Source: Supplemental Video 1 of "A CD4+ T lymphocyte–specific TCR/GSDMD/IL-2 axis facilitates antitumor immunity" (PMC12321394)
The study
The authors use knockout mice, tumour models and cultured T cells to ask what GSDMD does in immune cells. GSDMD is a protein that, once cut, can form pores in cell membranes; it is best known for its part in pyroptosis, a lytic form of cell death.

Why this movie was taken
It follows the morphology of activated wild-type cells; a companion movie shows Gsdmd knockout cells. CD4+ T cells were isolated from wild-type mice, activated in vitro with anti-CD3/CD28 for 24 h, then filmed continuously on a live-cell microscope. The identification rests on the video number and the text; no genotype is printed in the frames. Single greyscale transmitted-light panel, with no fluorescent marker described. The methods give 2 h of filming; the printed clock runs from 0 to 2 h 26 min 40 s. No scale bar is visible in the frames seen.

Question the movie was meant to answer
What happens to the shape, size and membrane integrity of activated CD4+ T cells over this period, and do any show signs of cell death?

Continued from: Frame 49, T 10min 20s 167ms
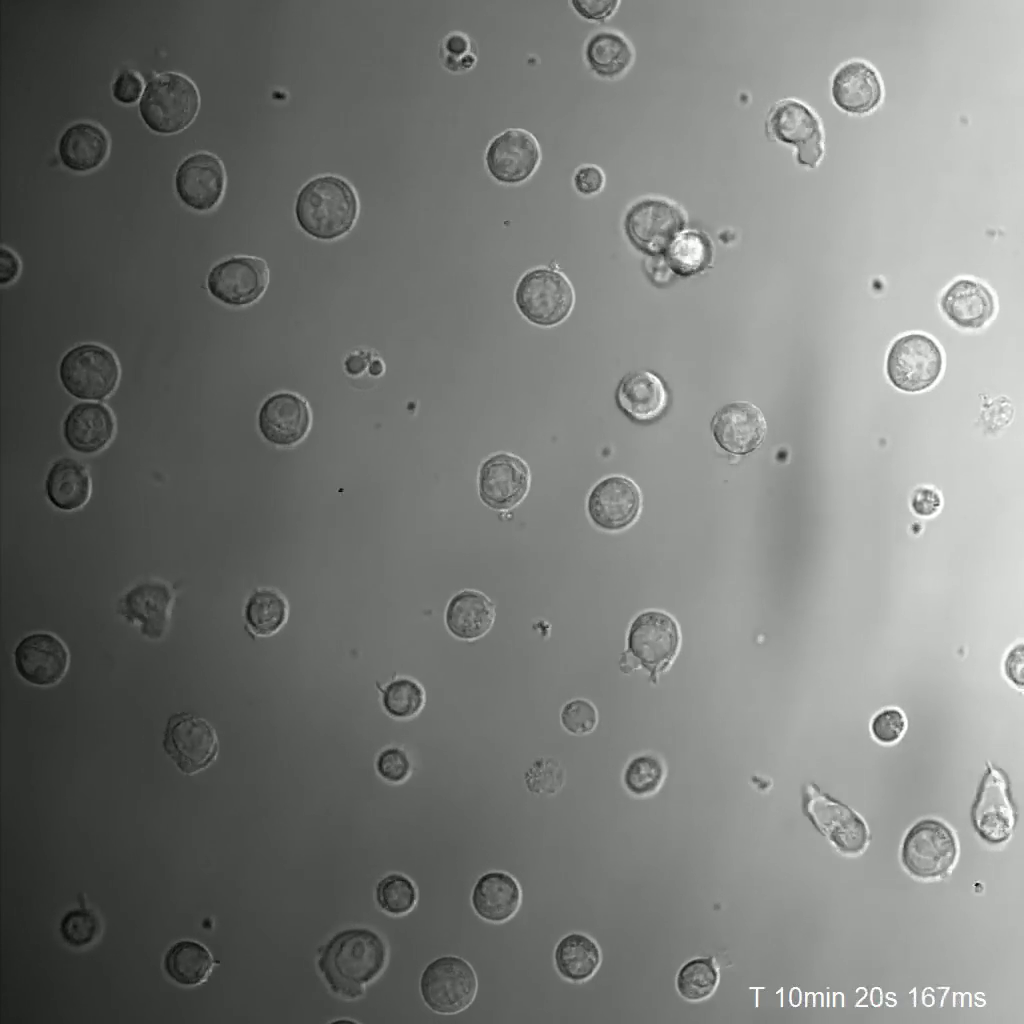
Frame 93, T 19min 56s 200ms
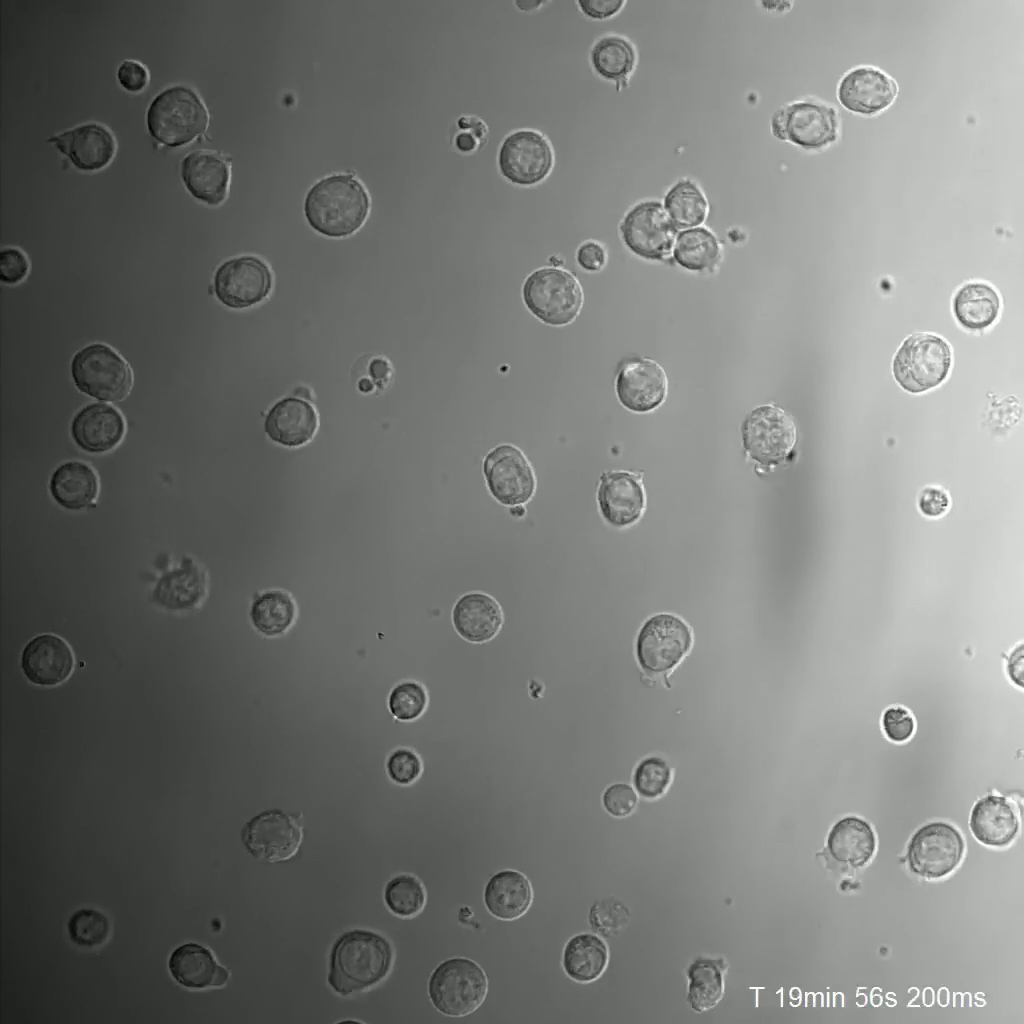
The clustered cells unstack, and by about 18 min three textured cells with defined edges lie side by side, two with ruffled margins. The bright sphere was therefore probably a living cell lifted above focus, not a dying one. The dark-spotted body shows beneath the pile near 13 min, and afterwards granular material stays wedged between the three cells, as apoptotic fragments would. I cannot trace its identity through the pile.

The ruffled lower-left cell moves about two diameters, but a granular remnant and a small round cell drift the same general way, so its movement may be passive transport of a loosely attached cell. The blast right of centre also travels that way. It trails a tail near 15 min and reaches a dark particle, but with dead remnants moving on a similar heading, fluid could carry it too and migration is not shown. It is now coarsely granular with small basal knobs; ruffling or blebbing could explain these, and it needs watching.

The pear-shaped and knobbed cells flanking the large blast have rounded up with persistent ruffles, and I see no clear lysis.

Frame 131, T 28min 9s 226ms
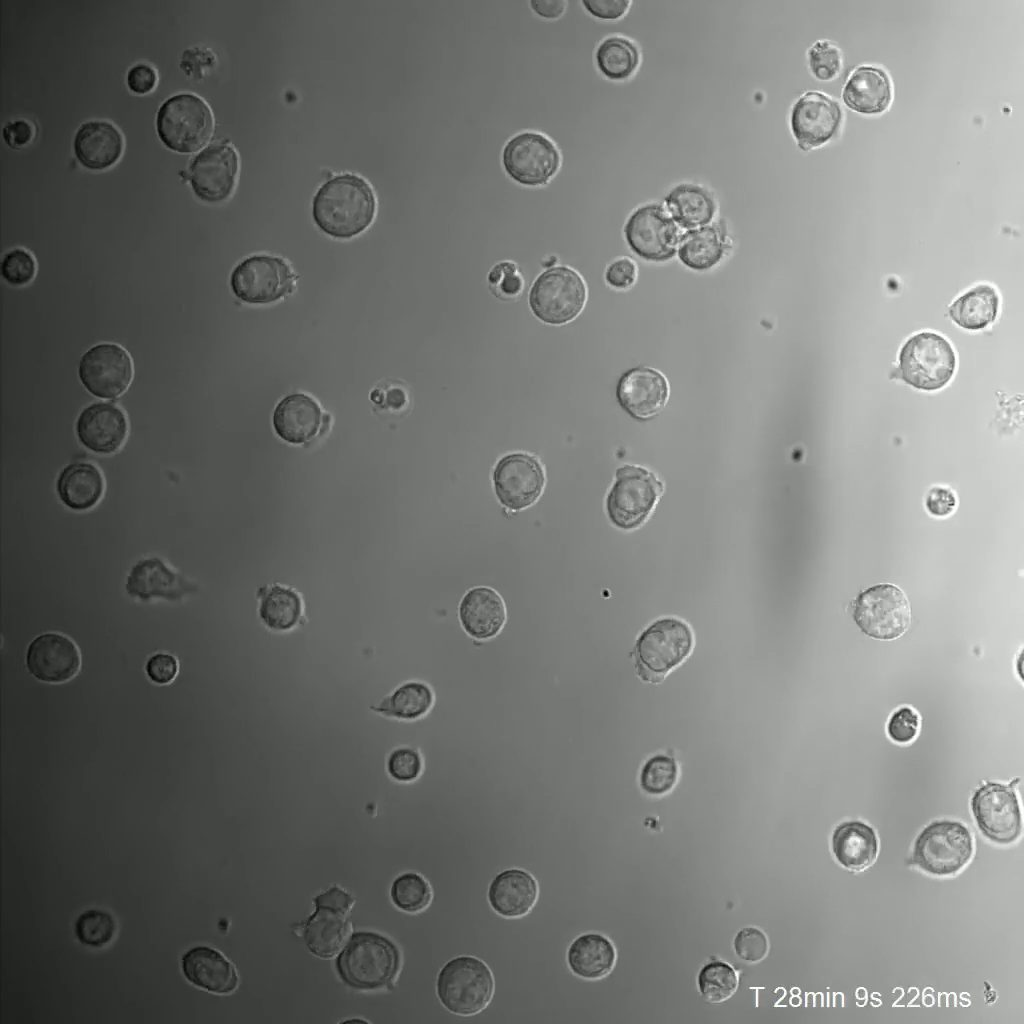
The granular blast right of centre is the cell whose integrity is most in question. It travels about four diameters, passing the stationary dark particle without taking it up, but it stays mostly round, and a pale spherical body lower down drifts a similar distance in the same direction. Passive movement of a loosely attached cell is at least as likely as crawling. Its basal knobs are gone by 22 min and a looped bleb or ruffle near 27 min vanishes, so its cortex may still be active. It ends pale, granular and without a clear nuclear outline, but it has not swollen: its width is close to that at the start. Early damage or a position off focus could both explain its look, whereas lytic ballooning does not fit.

Other blasts keep remodelling. The ruffled lower-left cell reaches a large blast by about 25 min and fans out a sheet beside it, so this new pair forms by contact and not by division. A small round cell becomes teardrop-shaped. The blurred cell at far left elongates and tapers, so low contrast alone does not mean lysis.

A granular ghost drifts in at upper left, already collapsed. Fragmented corpses drift without visible engulfment, and I see no bursting.

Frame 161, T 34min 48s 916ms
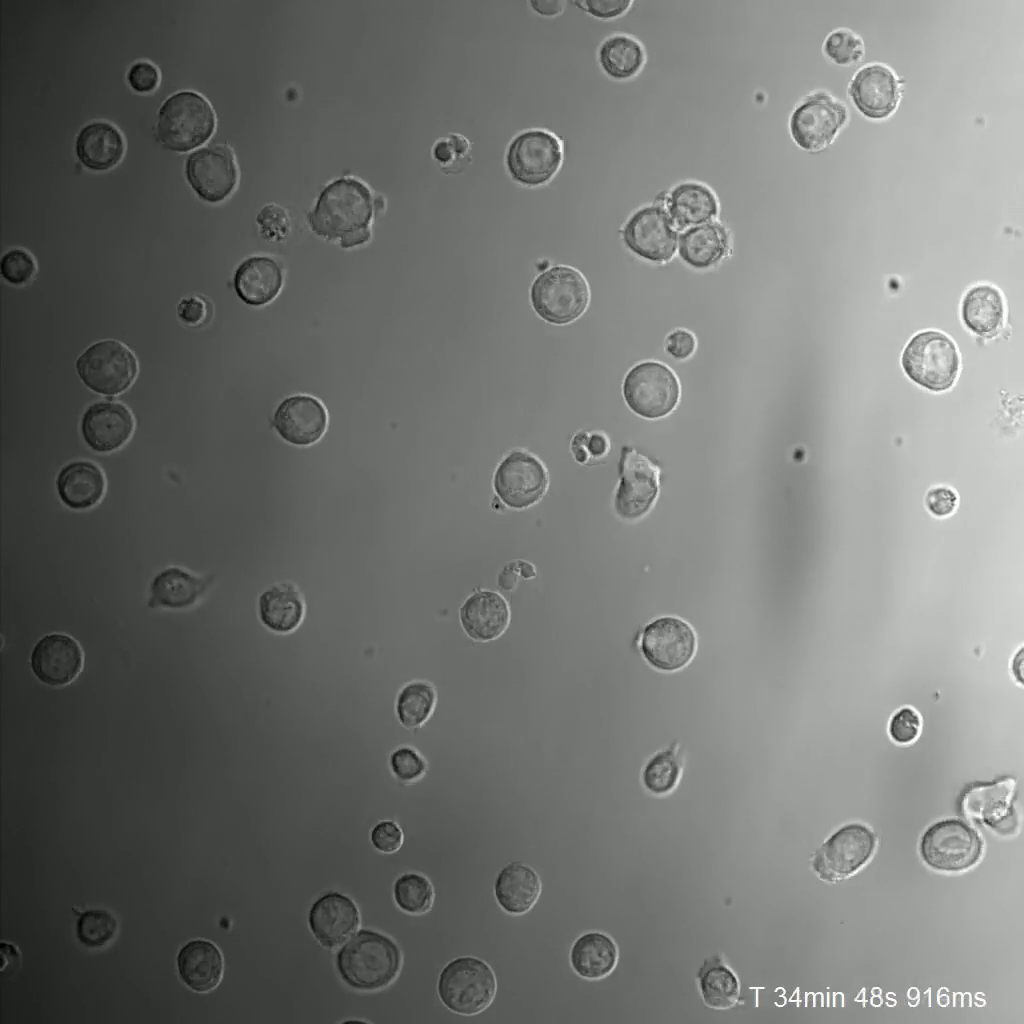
The drift now separates loosely held cells and corpses from settled ones. The two-globule corpse, a granular remnant, a small round cell and the pale granular blast all move several blast diameters in broadly the same direction, while most blasts stay put and ruffle. Fluid probably carries the movers, and poor attachment alone does not mean death. The granular ghost at upper left comes to rest beside the large blast there.

The granular blast brushes past a small dark cell, with a frilled process at their contact, and reaches the edge blasts by about 32 min 40 s. It stays pale, evenly granular and without a clear nuclear outline, but does not burst. It is at the frame edge by 33 min and then gone, so it probably drifted out and its integrity remains unresolved.

The settled blasts still drive protrusions, probably by actin assembly and myosin contraction. One withdraws a basal ruffle, re-forms it near 34 min, then smooths within a minute. Another grows blunt flaps, and the edge blast goes from forked processes to a bright, irregular form whose recovery needs watching. I see no bursting.

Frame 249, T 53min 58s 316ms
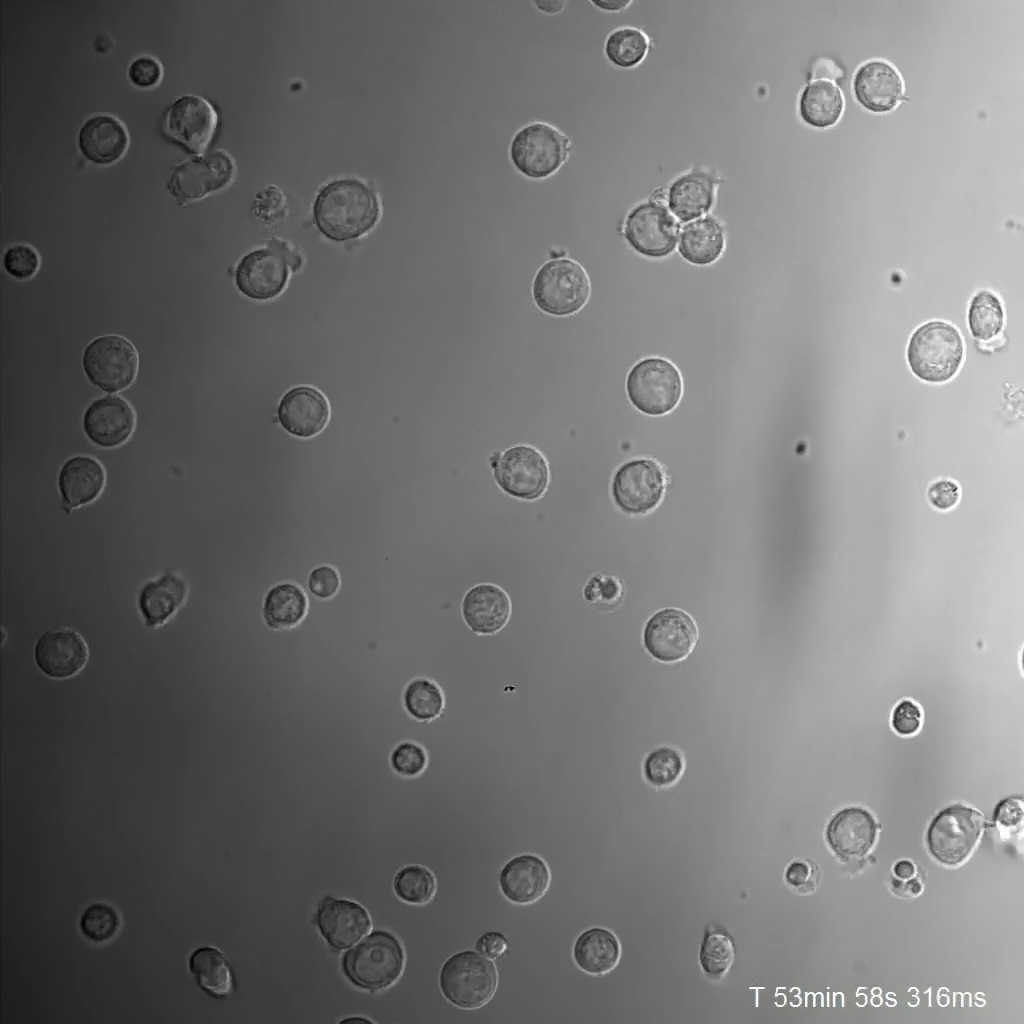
The settled blasts still cycle their cortex nearly an hour in, so most probably keep the energy supply and membrane integrity this needs. The large blast with blunt flaps turns angular, then is nearly smooth and round by the end. The irregular central blast rounds up, briefly extends toward a passing corpse near 50 min, then retracts without visible uptake. The bright edge cell shifts between rounded and spread forms, which weakens my concern about early death. It ends at the frame edge, joined by a thin strand to a newly teardrop-shaped neighbour.

The drifting corpses reveal more. Several hold dense globules inside a thin, pale, round envelope, suggesting chromatin condensation followed by membrane ballooning, probably secondary necrosis. Shape alone cannot assign this to GSDMD or another pore. They drift in already dead, and because several look alike, my earlier tracking of one two-globule corpse is uncertain.

An upper-right blast becomes bright and compact, then bears a pale cap, perhaps a bleb; its retraction would argue for viability. I see no clear bursting.

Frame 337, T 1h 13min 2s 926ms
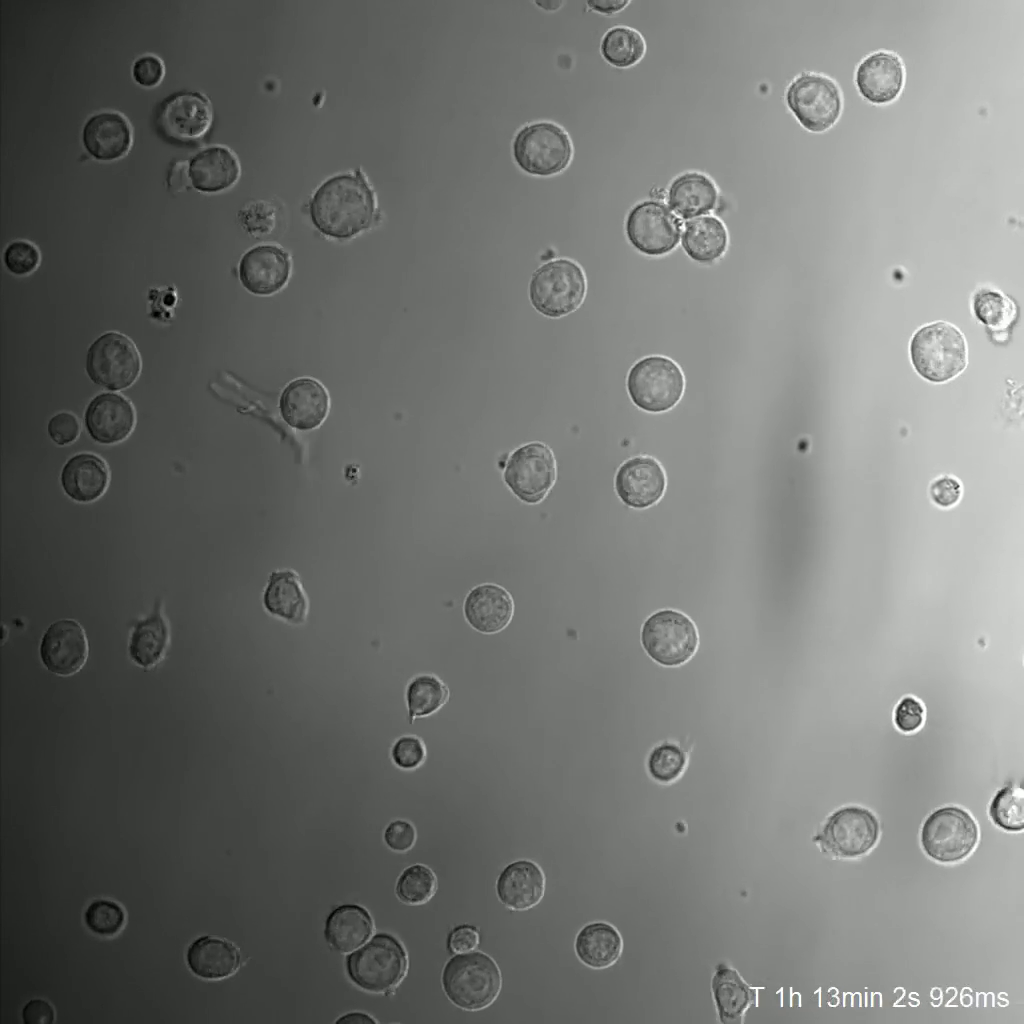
The settled blasts still turn over protrusions without lasting damage past the hour, which fits intact, energized cells. The clearest test is a large, smooth blast on the right. From about 59 min its rim wrinkles and its interior turns pale and coarsely granular, as a leaking cell might look, yet by 1 h 4 min it is round, smooth and sharply rimmed again. Cortical ruffling or a shift in height therefore explains this look better than lysis does, so a granular appearance alone is weak evidence of death.

The upper-right blast loses its pale cap by about 57 min and ends broader, with a clear rim, so the cap was probably a reversible bleb or lobe. The blast right of centre grows a thick lobe near 1 h, passes through an irregular, bright-lobed form, then becomes smooth and round. At lower right, a blast detaches from its thin strand, replaces a ruffle with a spike and then a tail, and rounds up by 1 h 13 min.

The fibrous sheet now beside a round left-hand blast is not its protrusion: it drifts in from upstream by 1 h 6 min and catches there. It may be extracellular debris, possibly released chromatin. Fragmented corpses and small round cells also drift past.

Two small dense cells at right keep fixed outlines, so they may be quiescent or already dead. I see no bursting.

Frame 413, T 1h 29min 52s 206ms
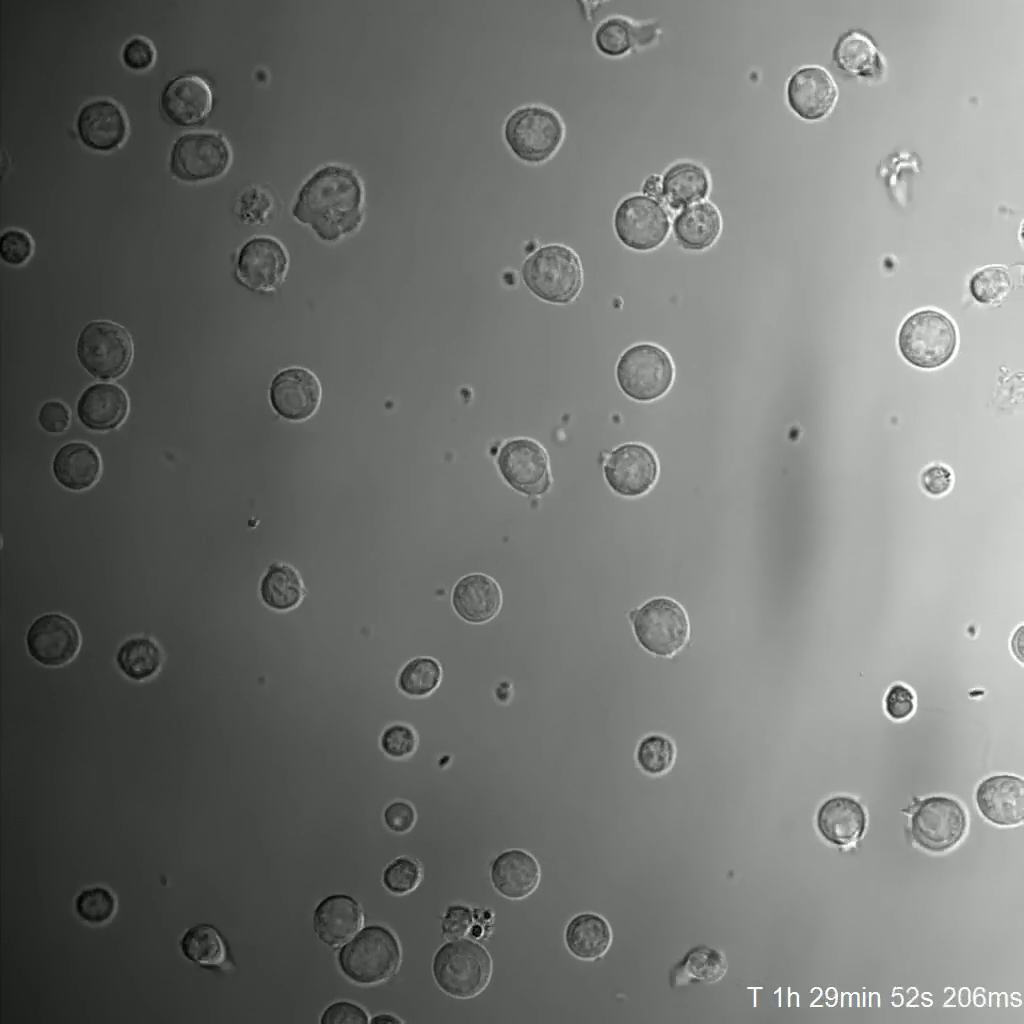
The settled blasts still start and resolve protrusions at 90 minutes, so most probably keep the ion gradients and ATP needed to work their cortex. One blast right of centre forms a smooth lobe near 1 h 21 min, is round three minutes later, then grows a ragged tuft on another flank that shrinks to a stub. The smooth lobe fits pressure-driven bulging and the tuft local actin growth; a leaking cell would not be expected to recover so cleanly. A nearby round blast at lower right now sprouts spikes.

The fibrous sheet slips off its blast within about 2.5 min, drifts past other cells and is gone by 1 h 21 min, leaving the blast smooth and intact. That supports loose debris. A multi-globule corpse arrives beside a small cell resting on a large blast; contact is not evidence of uptake.

The far upper-right blast turns bright and compact, then irregular with a dark flap. Earlier cells recovered from similar forms, but its fate is open. The two small dense cells remain unchanged, and I see no clear bursting.

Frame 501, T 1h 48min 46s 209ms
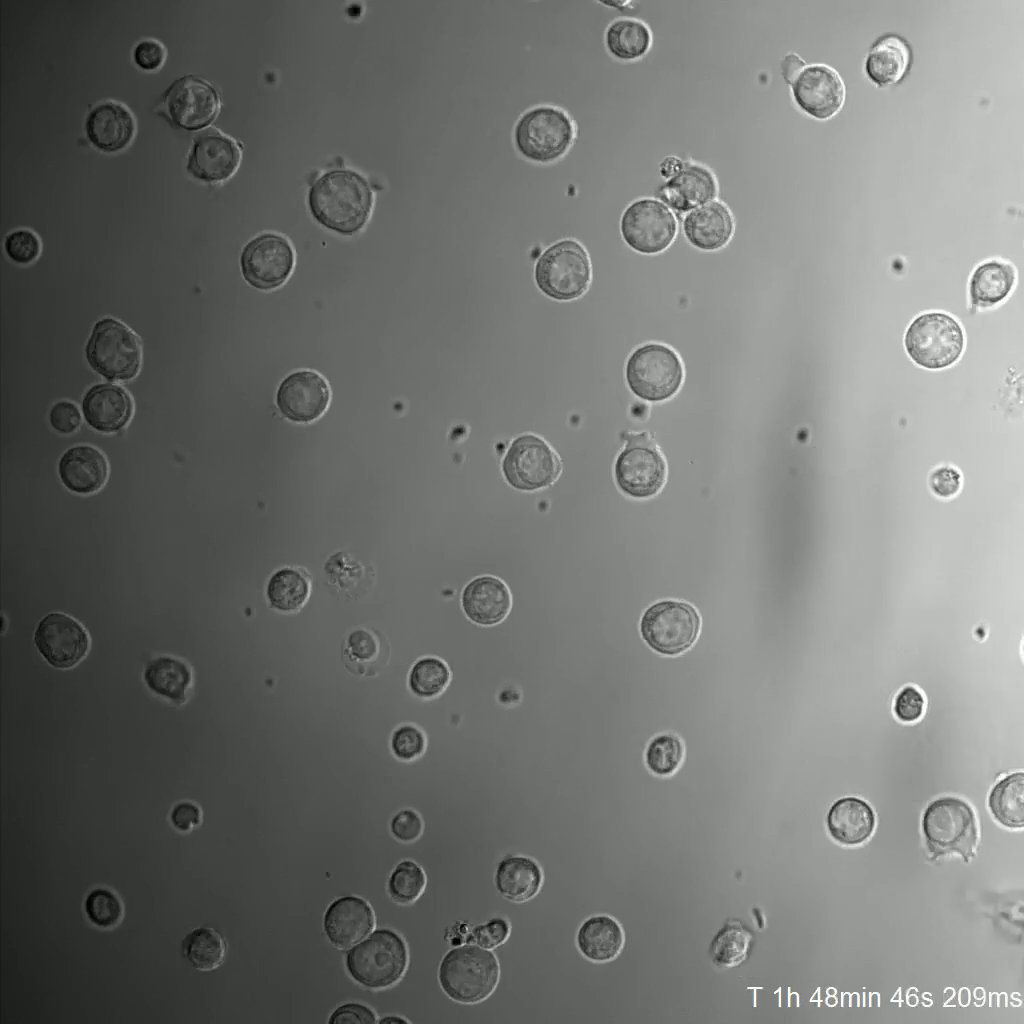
The settled blasts still start and dismantle protrusions at 1 h 48 min, so most probably retain the ATP and ion gradients this needs. One blast right of centre enlarges its tuft by 1 h 33 min, loses it within about 2.5 min, ruffles the opposite flank and ends smooth. At lower right, one blast loses its spikes, fans out a lobe near 1 h 32 min, is smooth for several minutes, then ruffles again.

At about 1 h 46 min a wide fibrous sheet, more than five blasts long, sweeps across the right side and snags on that lower-right blast before pulling away within a minute. The two-pronged flap left at the blast's base may be membrane it tugged out, or a protrusion of the cell's own. The blast keeps its sharp rim, and those the sheet passed stay intact. The sheet may be clumped debris or chromatin released by dead cells.

The far upper-right blast loses its flap and rounds up, making lysis less likely, though its bright crescent persists. Its neighbour ends with a pale lobe whose retraction is worth watching.

Two ghosts drift past, each a compact granular body in a thin, pale envelope about as wide as a blast. One had rested beside the large upper-left blast for about an hour; the other enters near 1 h 32 min, already collapsed. Secondary necrosis and GSDMD lysis could look alike. The small dense cells remain unchanged, and I see no clear bursting.

